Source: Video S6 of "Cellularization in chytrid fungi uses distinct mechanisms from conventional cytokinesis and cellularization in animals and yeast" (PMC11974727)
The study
The authors film live sporangia of the chytrid fungus Spizellomyces punctatus. A sporangium is a walled mother cell with many nuclei whose cytoplasm is partitioned into single-nucleus daughter cells (zoospores). They use fluorescent strains, drugs and laser ablation to study how this happens.

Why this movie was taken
It follows centrioles and membrane together in living sporangia; no drug treatment is mentioned. Green is SAS6-mClover3, a tagged core component of centrioles. Magenta is the membrane dye FM4-64. Three panels sit side by side: left, the period around entry into cellularization; center, a period during cellularization; right, the complete process. Each panel has its own clock (left and center in hh:mm:ss, right in min), and they need not run at the same rate or end together; a finished panel may go black. The methods give 30 s sampling for high-frequency imaging, citing this video, but do not say which panels. Scale bars 5 µm.

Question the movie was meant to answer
Where are the centrioles relative to the membrane, and how do their positions and the membrane's shape change over time?

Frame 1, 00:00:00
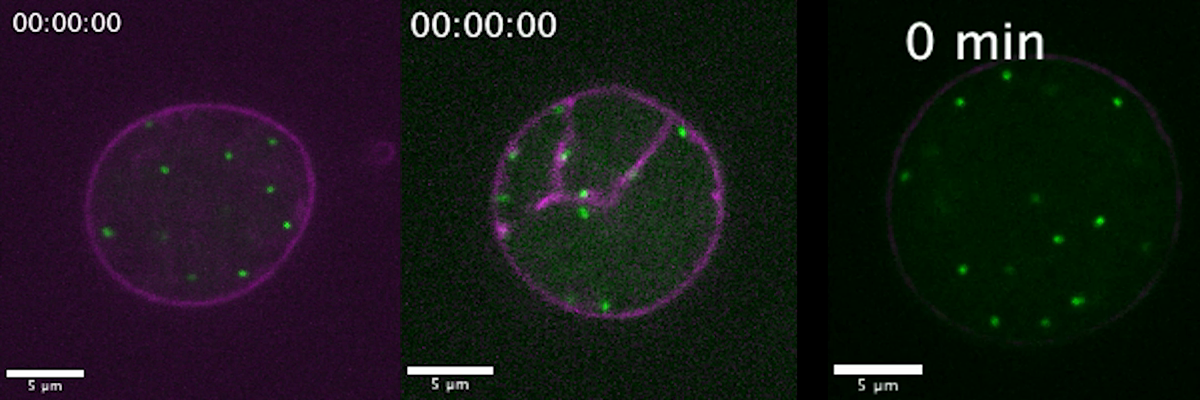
A sporangium of *Spizellomyces* is one walled cell in which many nuclei share a cytoplasm, and it must build enough plasma membrane to enclose each nucleus in its own zoospore. Chytrids, unlike most familiar fungi, keep centrioles. These normally organise microtubules near the nucleus and later serve as the basal body of the zoospore's single flagellum, so each daughter needs its own set. SAS6 marks the centriole core, and each spot is probably a centriole or an unresolved pair; FM4-64 marks plasma membrane and membrane continuous with or derived from it. The movie asks whether centrioles sit where new membrane forms, which could link each furrow to a nucleus.

The left and right sporangia are still undivided: FM4-64 outlines only the cell edge, faintly on the right, while centrioles are dispersed, some near the surface and others apparently deep in the cytoplasm. Dimmer spots probably lie out of focus, so depth is uncertain. The central sporangium has begun partitioning. Membrane sheets run inward from its surface and meet in the interior, while much of the cytoplasm remains undivided. Several of its centrioles lie against the surface or along these sheets, including two beside the inner junction. That association fits centriole-linked furrowing, but one frame cannot show which arrived first.

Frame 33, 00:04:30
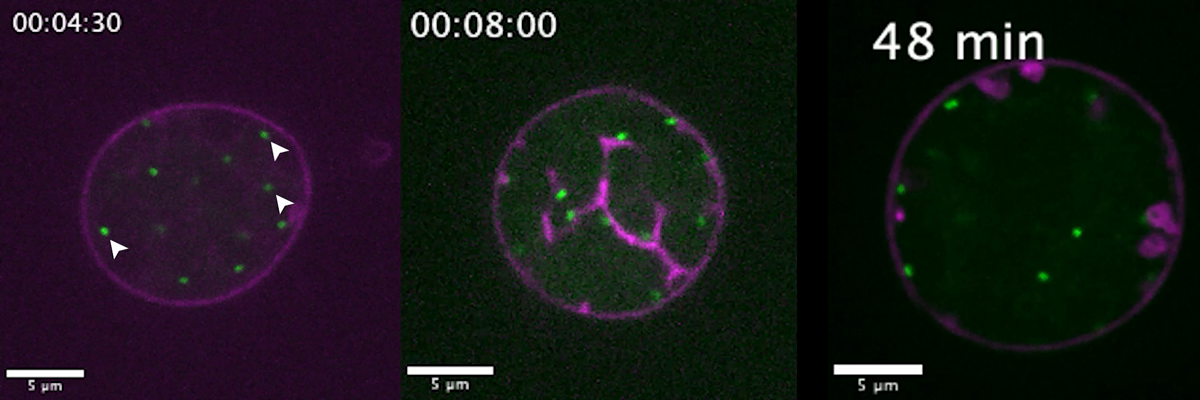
The sporangia show two stages: centrioles and membrane gathering at the surface, then furrows reshaping with centrioles attached. In the complete sequence, centrioles change position while FM4-64 shows only a smooth outline until 33 min. At 36 min bright patches appear at the surface, and by 48 min several are bulbous pockets bulging into the cytoplasm. Most visible centrioles are now peripheral, though two remain deep. The pockets are probably early furrows fed by added or infolded membrane; some have no centriole in this plane, so cause remains open.

In the partitioning sporangium, a new furrow dents the surface by 1:30 and joins the inner network by 3:30. Sheets branch, bend and partly lose their surface connection in this section. Many centrioles stay beside them, including a pair flanking one sheet at about 4–5 min, as expected if neighbouring nuclei face a shared boundary.

The entry-stage sporangium changes less, but FM4-64 slowly thickens at one surface site by 4:30, where the nearest centriole is about 1 µm from the membrane and not visibly touching it. The display pauses there to mark three other centrioles, also near but not clearly at the surface.

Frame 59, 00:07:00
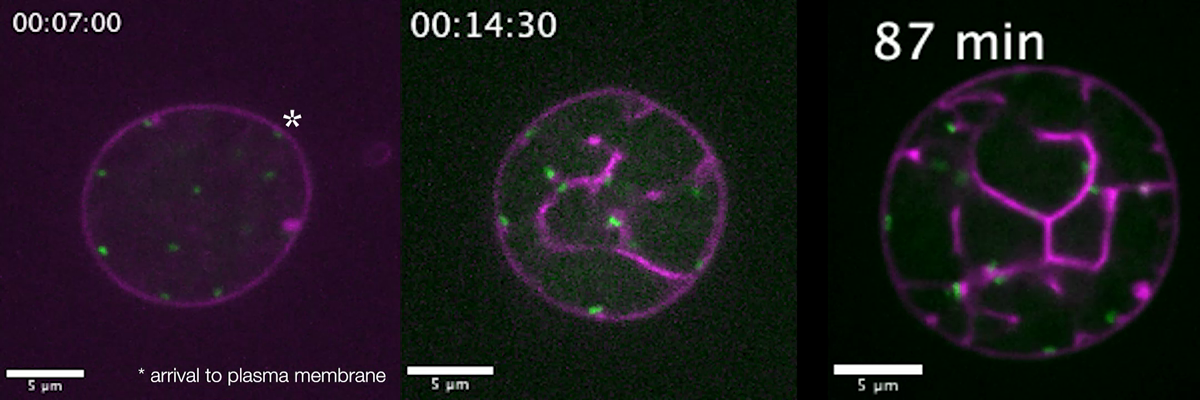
Centrioles now reach the plasma membrane, and in the complete sequence a slow surface phase gives way to rapid furrow growth. In the entry-stage sporangium, the authors mark arrivals at 6:30 and 7:00. Neither site has an obvious FM4-64 pocket yet, so there docking probably precedes membrane build-up. The order is less clear at the patch already thickening at 4:30: it grows bright by 6:00, while its nearby centriole comes up against the membrane only at about 5:30. A smaller patch forms at the upper surface by 7:00, beside a centriole that was there from the start.

In the complete sequence, pockets multiply until 60 min, several with centrioles beside them, and at 60–63 min a small membrane profile also sits next to a centriole deep in the cytoplasm. Flat plates appear by 69 min, a long sheet crosses the cytoplasm by 72 min, and by 84–87 min sheets form straight-edged polygons with three-way junctions. Pockets may therefore store membrane as well as start furrows. The polygons suggest sheets under tension, perhaps from actomyosin, though neither is labelled.

The partitioning sporangium keeps remodelling: its central junction opens at 10:00, sheets bend around a compartment, and new ingrowths appear at the surface by 14:30. A centriole pair stays near the inner sheet ends from 10:00, suggesting a persistent association.

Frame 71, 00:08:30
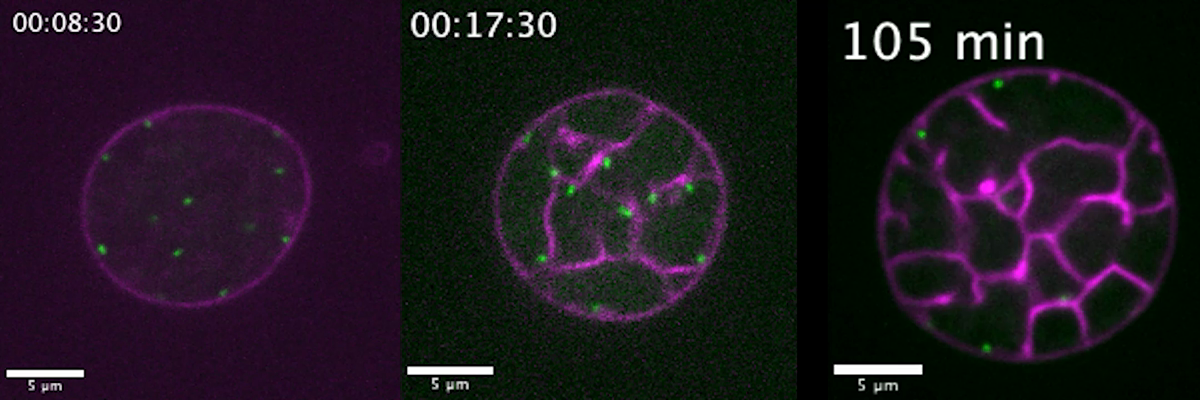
The sporangia in cellularization are joining separate furrows into a continuous network, the step that turns ingrowths into compartments. In the complete sequence, a few large polygons dominate until 99 min, then smaller ones fill much of the section by 102–105 min, many linked to the surface. The cytoplasm is probably being subdivided towards one nucleus per compartment, though nuclei are unlabelled and a focal shift could contribute to the abrupt change. Open sheet ends show that partitioning is unfinished.

In the partitioning sporangium, sheets link up between 15:30 and 17:30: one extends between the central centriole pair and a lower sheet, which straightens and closes off a compartment against the surface. Straightening again fits tension. Most centrioles stay beside membrane, whereas several in the complete sequence lie at the periphery, away from inner junctions, so not every junction needs one.

In the entry-stage sporangium, the bright surface patch fades to a haze by 7:30, and its centriole reappears at the surface there at 8:00. Also at 8:00 a small FM4-64 ring, already hollow, shows at the lower-left surface and is faint again by 8:30. Early membrane accumulations thus come and go in this plane, by remodelling or by shifting in depth.

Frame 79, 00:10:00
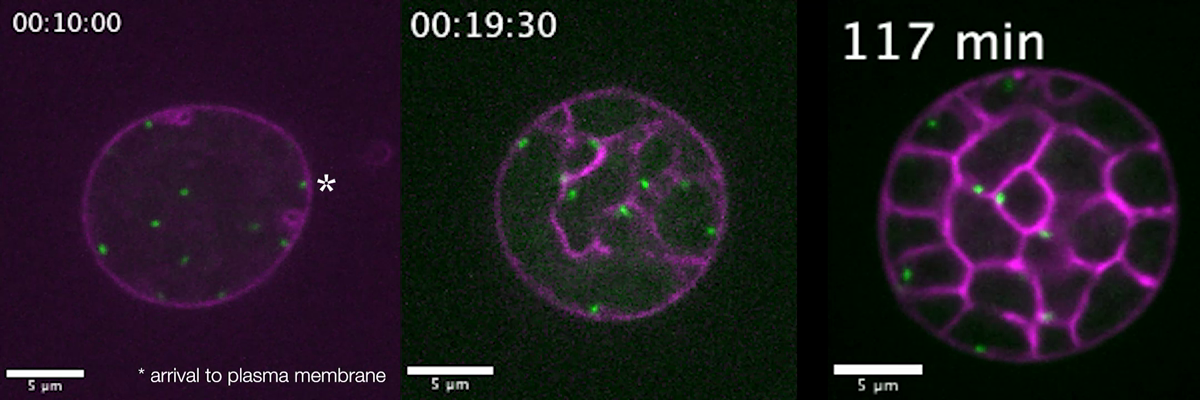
The two sporangia in cellularization now differ in how settled their walls are. In the complete sequence, the network closes into near-continuous compartments: most open ends join by 108–111 min, and by 117 min a ring of peripheral cells surrounds central ones. A small central compartment widens from a triangle to a polygon while one centriole stays in its corner; from 111 min a second lies just across that corner. This suggests neighbouring cells keep centrioles facing a shared boundary, perhaps by anchoring them to membrane.

In the partitioning sporangium, the lower sheet I described as closing off a compartment breaks up in this section by 19:00, leaving a hooked end. It has retracted or left the focal plane, so that closure was not stable here.

In the entry-stage sporangium, two FM4-64 pockets stand beside surface centrioles by 10:00. The upper one has grown next to a centriole present there from the start, which supports docking before membrane build-up. The right-hand one is hollow and lies where FM4-64 thickened before its centriole touched the membrane, so it does not show that order. A further arrival is marked at 10:00, just above this pocket, while other centrioles remain deep.

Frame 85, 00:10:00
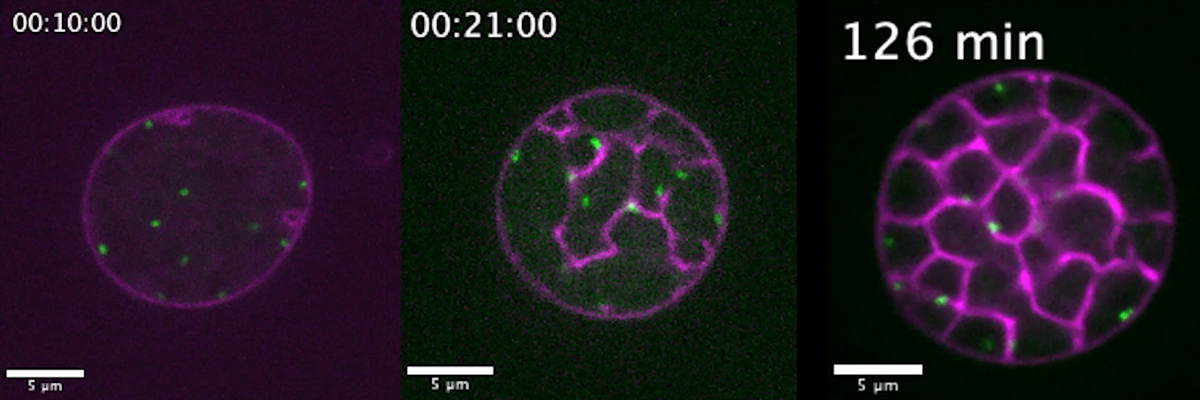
The sporangia are still rearranging their partitions while centrioles stay against them. In the partitioning sporangium, the hooked sheet end links up to the central junction by 20:30, and by 21:00 sheets from both sides and from above meet there, with a centriole at the meeting point. The break at 19:00 was therefore followed by a new connection, at least in this plane. A centriole at a junction could anchor or organise joining membrane, but could also be carried there.

In the complete sequence, compartments change shape and neighbours between 117 and 126 min, and some walls still have open ends, so the network is less settled than I suggested; cells may also be shifting through the focal plane. The small central compartment's centriole leaves its corner and moves along the wall, while its counterpart across the corner fades by 126 min. Membrane contact thus outlasts the fixed corner position. Near the surface, one signal resolves into two close spots, supporting paired centrioles.

The entry-stage panel is held at 10:00 and adds nothing new.

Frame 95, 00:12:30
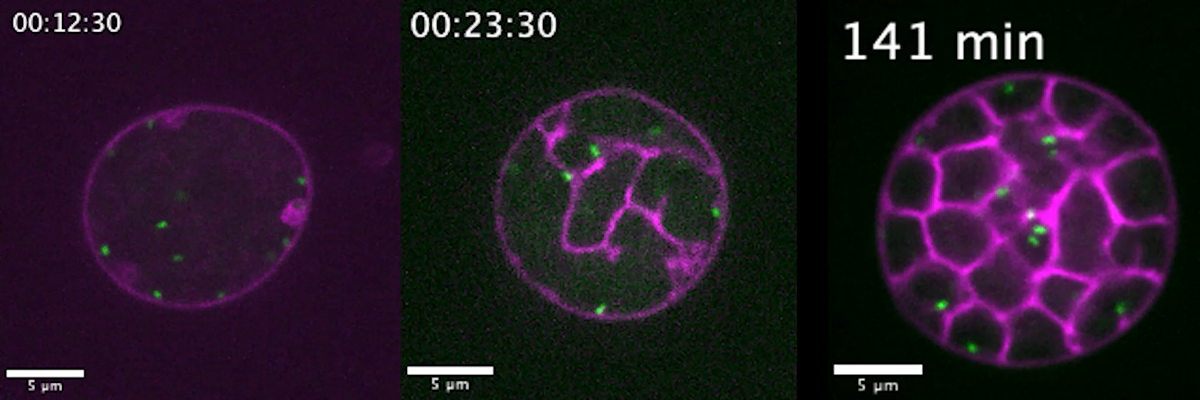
The sporangium nearest completion now keeps a fairly stable outer ring of cells while its centre still rearranges. Between 126 and 141 min, the small central compartment narrows, then loses its clear outline by 135 min, and diffuse FM4-64 replaces sharp walls there. The walls probably tilt or the cells slide through the focal plane, rather than membrane dissolving. Centrioles become concentrated here by 141 min, several around a thick membrane junction and some as close pairs. Neighbouring cells may be orienting their centrioles towards shared boundaries, though changing depth could also reveal them.

In the partitioning sporangium, wandering sheets straighten into a nearly closed four-sided compartment by 23:30, again consistent with tension. The junction keeps its centriole until 22:30 and persists without a visible one afterwards. Membrane convolutes near the surface, perhaps feeding another furrow.

In the entry-stage sporangium, the right-hand pocket, flanked by two docked centrioles, becomes brighter and more compact. The lower-left pocket first glimpsed as a ring at 8:00 returns at 10:30 near a surface centriole and is diffuse at 12:30, so early pockets vary in visibility in this plane.

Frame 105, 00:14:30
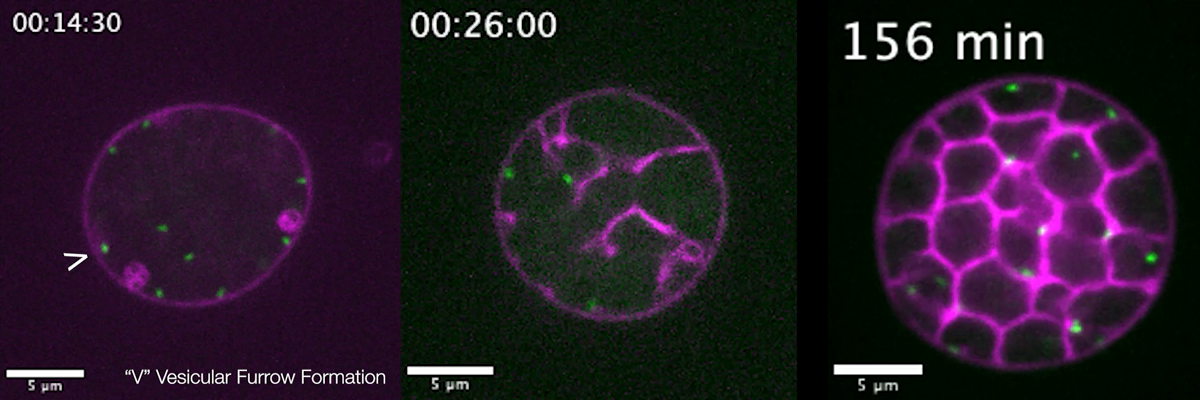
Membrane pockets at the surface of the entry-stage sporangium now mature into hollow furrows. The lower-left pocket sharpens by 13:30 into a ring with a dark lumen, and the right-hand one also looks hollow. At 14:30 the authors mark vesicular furrow formation at a different, subtler site: the left surface centriole they had marked as arriving at 6:30, where FM4-64 now begins to overlap it. Docking thus leads furrow formation by about 8 min at this site. The surface membrane is probably folding inward as a vesicle-like reserve beside centrioles, though whether the lumen opens outward is unresolved.

In the partitioning sporangium, the four-sided compartment opens: its side wall shortens from 25:00, leaving upper and lower sheets with free ends by 26:00. Retraction or tilting out of plane could explain this, so enclosure is again provisional here.

In the complete sequence, the centre regains sharp walls by 147 min, supporting tilt rather than dissolution. The elongated compartment gives way to smaller ones, by division or depth change. Two centrioles stay at or beside central walls and junctions from 150 to 156 min, supporting lasting membrane association.

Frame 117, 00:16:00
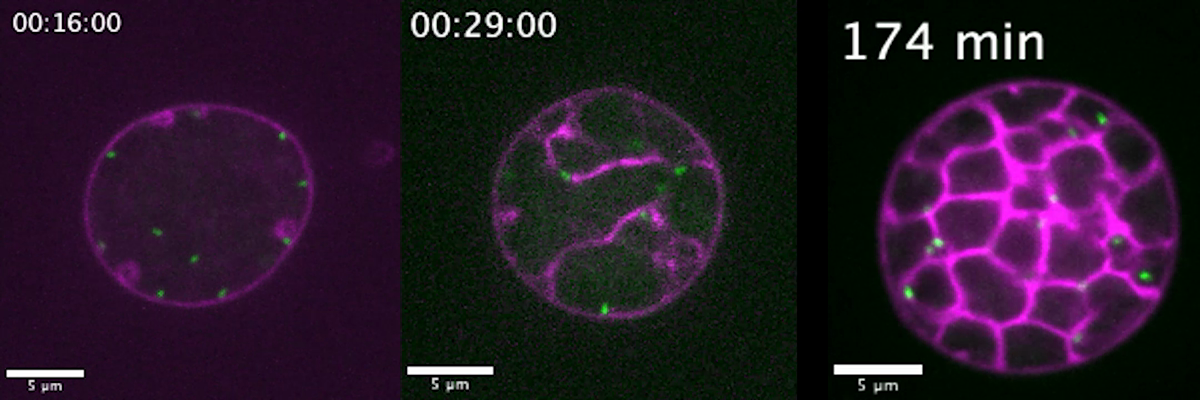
The sporangium in mid-partitioning is turning separate ingrowths into longer sheets that span its cytoplasm. By 27:00 the two upper fragments join into one sheet, and the lower sheet reaches the surface, marking off a compartment whose centriole sits at the opposite, outer membrane. One centriole stays at the bend of the upper sheet through 29:00, while others appear beside its free end and at the peak of the lower sheet from 28:30. The retraction I suggested at 26:00 was therefore local or a focal effect, since the sheets kept extending.

In the complete sequence, compartments persist but their small central members still change shape between 156 and 174 min. Centrioles remain at walls and junctions, and by 168 min two lie close together at a central one, as if neighbouring cells share that site. Junctional FM4-64 thickens, through membrane accumulation or tilted walls.

In the entry-stage sporangium, the upper pocket, almost lost from view at 12:00–14:30, is back by 15:30 beside its docked centriole. Pockets can therefore recur at the same docking site. The other two pockets blur, while two centrioles stay deep.

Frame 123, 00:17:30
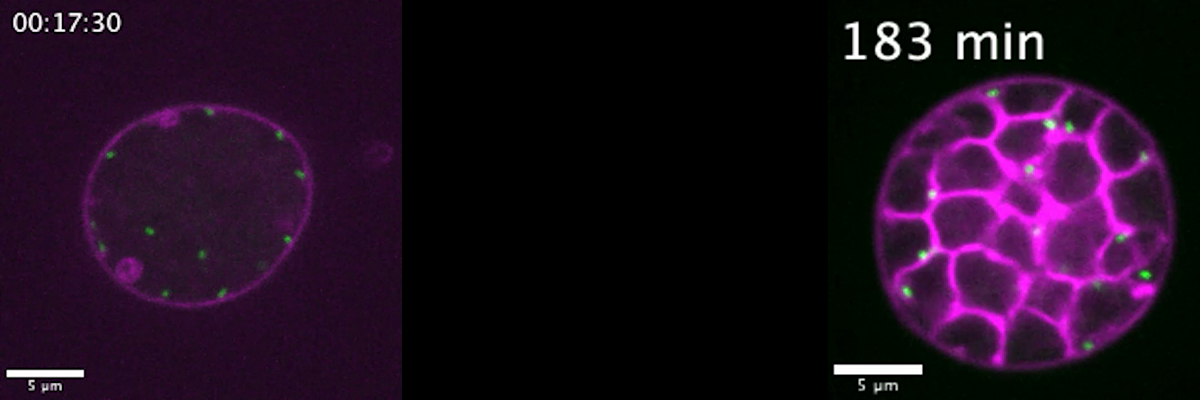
The partitioning sporangium pulls its lower sheet taut between attachment points, then its sequence ends at 30:00 with partitioning unfinished in this section. By 29:30 the wavy sheet has become two straight arms meeting at a peak, with a dim centriole tucked beneath the peak and another just above. A sheet under tension would look like this if held at the peak, perhaps by a centriole-linked anchor, though an out-of-view membrane junction could hold it equally well. By 30:00 the left arm loses its visible link to the surface and the upper fragments stand apart; with the centrioles dimming too, a focal shift is likely.

In the entry-stage sporangium, the lower pocket sharpens into a round, hollow structure while the right-hand one fades almost completely by 17:30, leaving its centriole at the surface. Docking thus outlasts a visible pocket here. Two centrioles remain deep.

In the complete sequence, most compartments persist to 183 min while small central ones keep changing. Several centrioles line a central wall at 180 min, supporting lasting membrane association.

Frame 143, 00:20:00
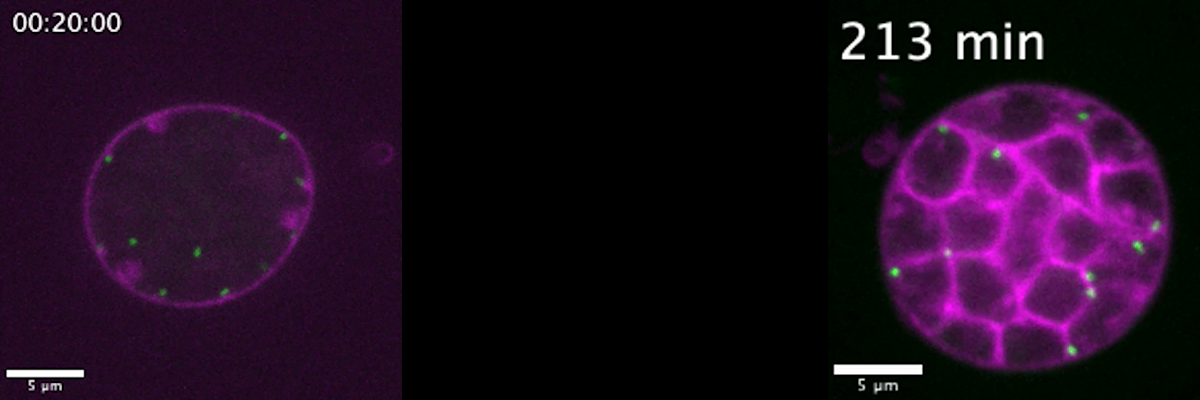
The sporangium at the start of cellularization keeps building furrows where centrioles are docked. The authors mark another vesicular furrow at 19:00, beside the centriole they had marked as arriving at 10:00, and a small FM4-64 patch is there by 20:00: docking led by about 9 min. The right-hand pocket I described as fading returns by 19:00 and brightens by 20:00, so that loss was temporary in this plane. The lower-left pocket loses its sharp ring, through reshaping or focus. One of the two deep centrioles moves steadily towards it, from about 4 to 2.5 µm below the surface in 2.5 min, while the other stays deep. Such a course looks directed, perhaps carried with its nucleus, though two-dimensional drift is not excluded.

In the complete sequence, the smallest central compartments give way by 192–201 min to fewer, larger profiles, and by 207–213 min walls look softer and some cells rounder. Cells may be relaxing or rounding as zoospores mature, but the central blur suggests that moving cells or a focal shift contributes. Merging is not shown. Most visible centrioles still lie beside membrane, including two close together at a wall at 213 min, so the association outlasts furrow growth.

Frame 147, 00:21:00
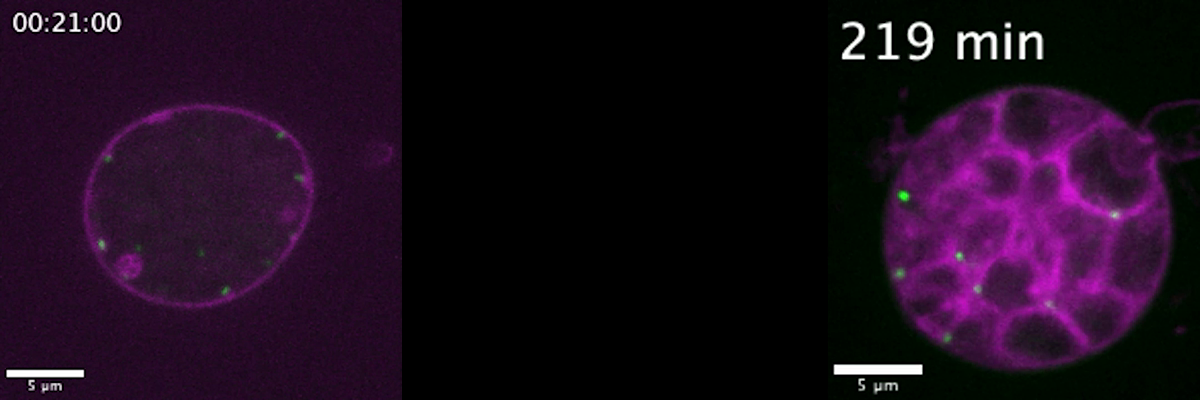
The zoospores in the complete sequence now shift too much to keep stable neighbours, which fits mature, separate cells moving inside the wall before release. Between 213 and 219 min the cell mosaic is reshuffled at each 3 min step, walls soften, and a large rounded cell appears near the surface with a centriole on its inner boundary. Cells moving through the focal plane probably explain this better than new partitioning. A round, membrane-bound body about 4 µm wide lies against the outside of the sporangium at 216 min and only fragments remain there at 219, when a thin-walled rounded outline abuts the opposite side next to the large cell. In *Spizellomyces*, zoospores are 3–5 µm wide and leave through discharge papillae (PMC7213984), so these could be escaping cells or papillae, but their origin is not shown and the sporangium is still full. Most centrioles remain at or near membrane.

In the entry-stage sporangium, the lower-left pocket regains its round, hollow form, so its earlier blurring was not collapse. The deep centriole that approached it now stays on its cytoplasmic side. The upper pocket flattens and the right-hand one fades by 21:00. Both inner centrioles also dim, so a depth change may contribute.

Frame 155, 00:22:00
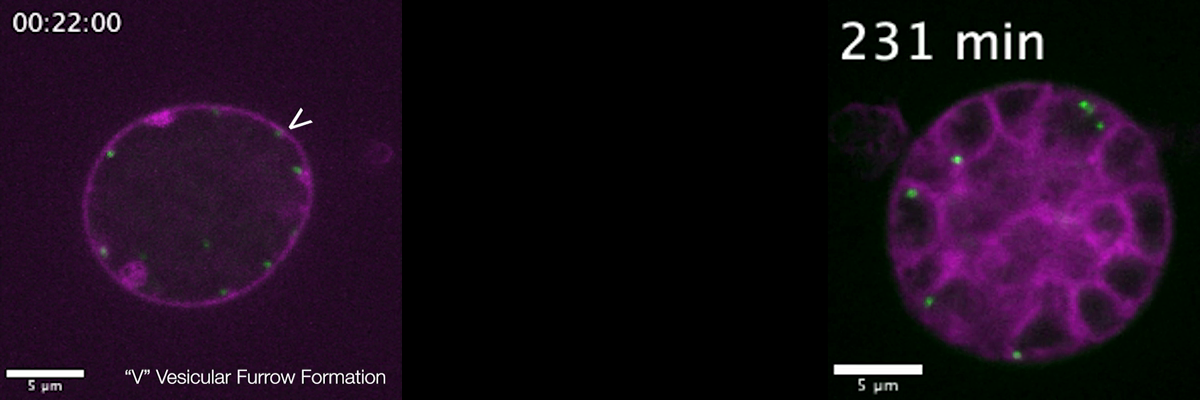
The zoospores in the complete sequence keep moving past one another, as expected of separate cells becoming motile before release. Their arrangement changes at every 3 min step from 219 to 231 min, too fast for the slow sheet remodelling seen earlier, and by 231 min rounded cells line the wall while central outlines blur, probably through motion or focus. Most visible centrioles still sit at or near cell boundaries, including a close pair beside a central wall at 228 min. Membrane-bound bodies recur outside the same two sides of the sporangium and change shape, which would fit exit sites or zoospores lingering there. I see no SAS6 spot inside them and the sporangium stays full, so release remains unproven.

In the entry-stage sporangium, the authors mark another vesicular furrow at 22:00, beside the centriole they had marked as arriving at 7:00. Little FM4-64 has accumulated there yet, so docking leads by 15 min or more at this site, the longest delay of the three sites they follow. The flattened upper pocket brightens again, and another centriole becomes visible at the lower surface.

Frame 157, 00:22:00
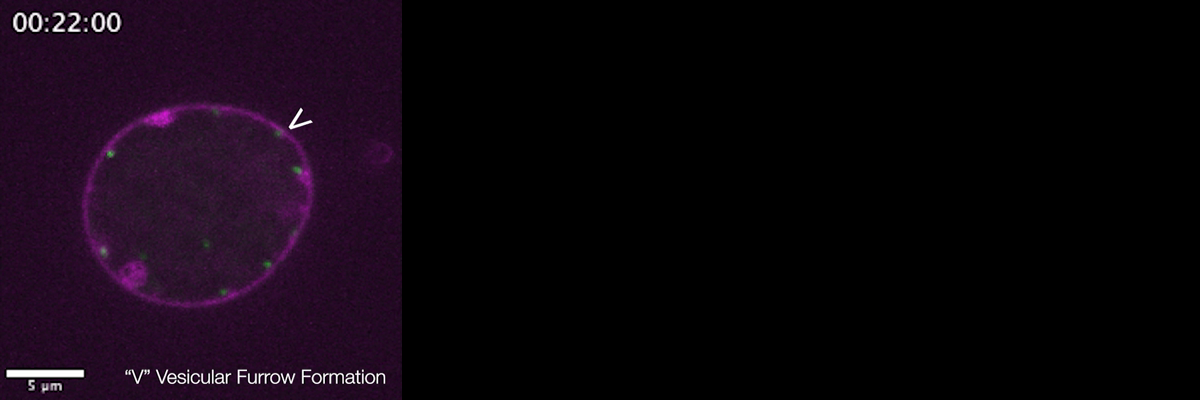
The sporangia show no new biology here: the entry-stage recording is held at 22:00 with its docked centrioles and furrow pockets unchanged, and the complete sequence has ended. The blank panel is the end of that recording, not zoospore release; when last seen at 231 min, the sporangium was still full of cells. Release therefore stays undocumented here, and my reading of the late movement as zoospores becoming motile remains an inference.

The entry-stage sporangium is left with its newest marked site as a docked centriole with little FM4-64, alongside older sites with bulky pockets and at least one centriole still deep. Sites within one cytoplasm thus seem to start furrows at different times, with docking usually first. Whether centrioles cause membrane to gather or only mark where it will remains open, because nothing here removes or displaces them.

